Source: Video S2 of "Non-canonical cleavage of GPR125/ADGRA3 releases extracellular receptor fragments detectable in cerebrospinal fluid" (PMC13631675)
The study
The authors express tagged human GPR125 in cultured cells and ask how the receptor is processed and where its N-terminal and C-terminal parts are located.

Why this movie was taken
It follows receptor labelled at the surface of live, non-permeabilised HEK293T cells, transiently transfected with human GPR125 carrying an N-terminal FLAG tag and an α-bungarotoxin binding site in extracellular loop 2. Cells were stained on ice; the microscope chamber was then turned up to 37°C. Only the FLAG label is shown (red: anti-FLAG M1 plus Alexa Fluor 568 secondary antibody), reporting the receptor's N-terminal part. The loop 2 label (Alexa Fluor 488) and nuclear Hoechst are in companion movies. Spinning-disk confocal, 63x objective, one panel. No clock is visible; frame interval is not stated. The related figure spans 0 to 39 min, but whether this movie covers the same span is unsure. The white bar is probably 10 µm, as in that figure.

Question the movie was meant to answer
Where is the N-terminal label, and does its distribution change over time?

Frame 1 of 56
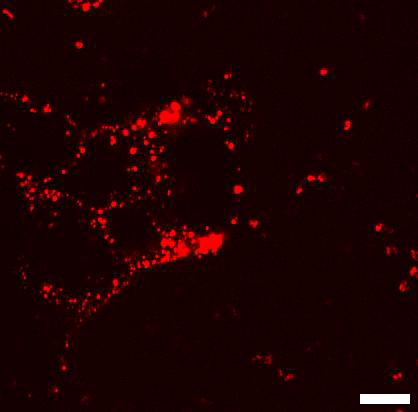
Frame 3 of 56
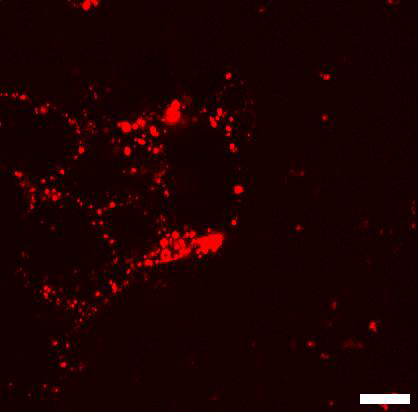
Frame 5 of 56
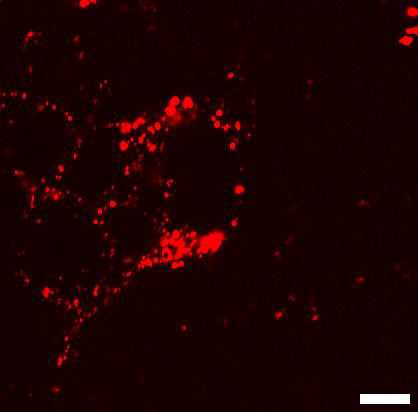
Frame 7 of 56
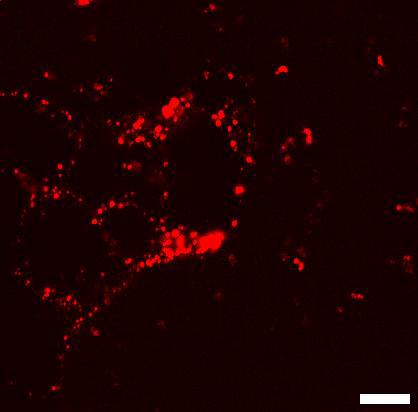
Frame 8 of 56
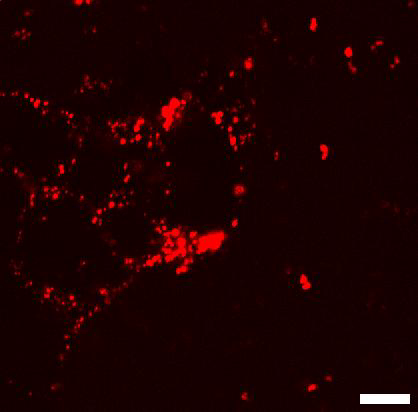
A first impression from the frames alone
N-terminal label is spotted where loop 2 label is reported as a continuous membrane line. FLAG is punctate from frame 1 and stays so. The companion comparison recorded in the notes, not visible in this channel, gives loop 2 as continuous lines. Two parts of one receptor would be expected to match if labelled equally. Inference: FLAG may be clustered or taken up before imaging, part of the surface pool may already have lost its N-terminal part, or bivalent antibody may gather FLAG while the toxin label does not cross-link. Since cleavage was proposed from fragment sizes without an established site, the second option deserves testing.

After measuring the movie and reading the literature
Receptor's two labels look spotted versus continuous
In two filmed fields of cells the antibody label on a receptor's outer end looks more spotted than a toxin label on another part of the same receptor; two-layer antibody staining gathering the receptors is the likeliest cause but was not tested, and loss of the outer end from part of the membrane is not excluded.

The tests that would decide the cause, a monovalent FLAG label, fixation before the secondary and a cleavage-deficient receptor, are absent from these movies. What follows separates what is seen from what is inferred.

Seen. The receptor carries an antibody pair on its N-terminus and a fluorescent toxin on loop 2. The companion movies show the same cells in both labels, in two fields. From the first frame loop 2 outlines cell contacts with some spots, and FLAG is dominated by spots. FLAG dipped deeper between peaks on 12 of 14 contour segments; one was tied and one reversed. Near-dark contour was 26% and 19% for FLAG, 5% and 0% for loop 2. The difference is graded: FLAG stays above background along most of the contour, and one summary, median over 95th percentile, runs the other way in the second field. Registration and bleed-through do not explain it. Loop 2 re-encoded as red H.264 kept its lines, but one harsh JPEG setting deepened its gaps to FLAG level in the first field, so compression may exaggerate the contrast there.

Free red debris is present, but in the second field 10 of 11 nuclei with little loop 2 had at most one FLAG spot, so most spots follow expression.

Inferred. Loop 2 is higher where FLAG is bright on 14 of 14 segments, only marginally on three, so many spots may hold both receptor parts; folds or endosomes could do the same. Cells were stained alive with toxin, bivalent antibody and polyclonal secondary, and first imaged at room temperature. Antibody gathering with early uptake is the simplest reading, about 55%. Published toxin-versus-antibody work on acetylcholine receptors and antibody patching cited for latrophilin-1 make it an expected kind of effect.

Against it: FLAG enrichment far exceeds loop 2 enrichment; 61 of 218 and 150 of 390 FLAG spots lie near cells without detected loop 2; ice should slow clustering. Loss of the N-terminus, which this construct sheds, may therefore contribute, though loss alone predicts a dimmer line. Fig S3B only weakly supports clustering without antibody.

The paper reports overlap at 0 min and separation on warming. Figure 2B, which shows this experiment, could not be opened. What remains is a caution for two fields of one construct: the labels already differ at the start, so later separation is hard to attribute to cleavage alone.

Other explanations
1. Part of the surface pool has lost its N-terminal part: about 25% as main cause, and likely a contributor. For: construct sheds ncNTF (Fig S4C); loop 2 lines with weak FLAG; FLAG/loop 2 ratio varies along contours. Against: loss alone predicts a dimmer line, not spots; the toxin-site construct shows a much weaker shed band than the parent. Untested: no cleavage-deficient control.
2. Native clustering or separate membrane anchoring of the NTF: about 12%. For: Fig S3B, spotted N-terminal mCherry against diffuse C-terminal eGFP in fixed, non-permeabilised cells. Against: includes internal pools, cytoplasmic C-terminal tag, not a matched surface test.
3. Reagent debris stuck to cells: under 5% as main cause. For: 27 of 218 S2 spots lie far from nuclei, as bright as cell spots (74.8 vs 70.0). Against: 10 of 11 low loop 2 nuclei in S5 nearly spot-free.
4. Compression, registration, bleed-through, display: about 3% as whole cause. Registration and bleed-through excluded. Compression unlikely but not fully excluded for S2 gaps (q10). Unknown display scaling and saturation remain.

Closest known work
Nearest, PMC12300799 (passages opened): latrophilin-1 NTF and CTF unevenly distributed, Pearson about 0.45, and cites earlier work where antibodies patch the NTF leaving the CTF untouched, with separate endocytosis. Same: adhesion GPCR parts differ at the surface; antibody patching. Differs: GPS-cleaved receptor, antibodies to both fragments. What is left as new is only the case: GPR125, with toxin versus antibody pair on one construct. The original 2004 EMBO paper was not found in the search and not read.
PMC9499342 (passages opened): monovalent bungarotoxin versus cross-linking antibody on acetylcholine receptor; antibody gives denser clusters. Same labelling contrast; fixed cells, nanometre scale. Against a simple transfer: in confocal/STED there both labels looked finely spotted, and toxin nanoclusters had larger areas.
PMC5852045 (opened): a minor EMR2 NTF fraction stays on the membrane without CTF.
PMC9133650 (opened): antibodies to GPR133 N-terminus, clustering on beads discussed.
PMC12059339 (opened): cites constitutive clathrin uptake of ADGRA3.
PMC7359698 (opened): favours small-tag over antibody labels. PMC3934987 (abstract only): cross-linking causes uptake of toxin-labelled receptor.

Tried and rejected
Loop 2-defined ridges favour loop 2, so two-channel hand-anchored contours replaced them. JPEG controls: q50 and q20 kept the loop 2 line, q10 weakened it to FLAG level in S1/S2, q5 broke it into blocks; H.264 kept it. Per-nucleus counts are rough: some nuclei merged, one S2 object is the scale bar, and one S5 object (6 spots) lies beside the bar. Spots were not tracked; spots on the membrane cannot be told from endosomes just under it.

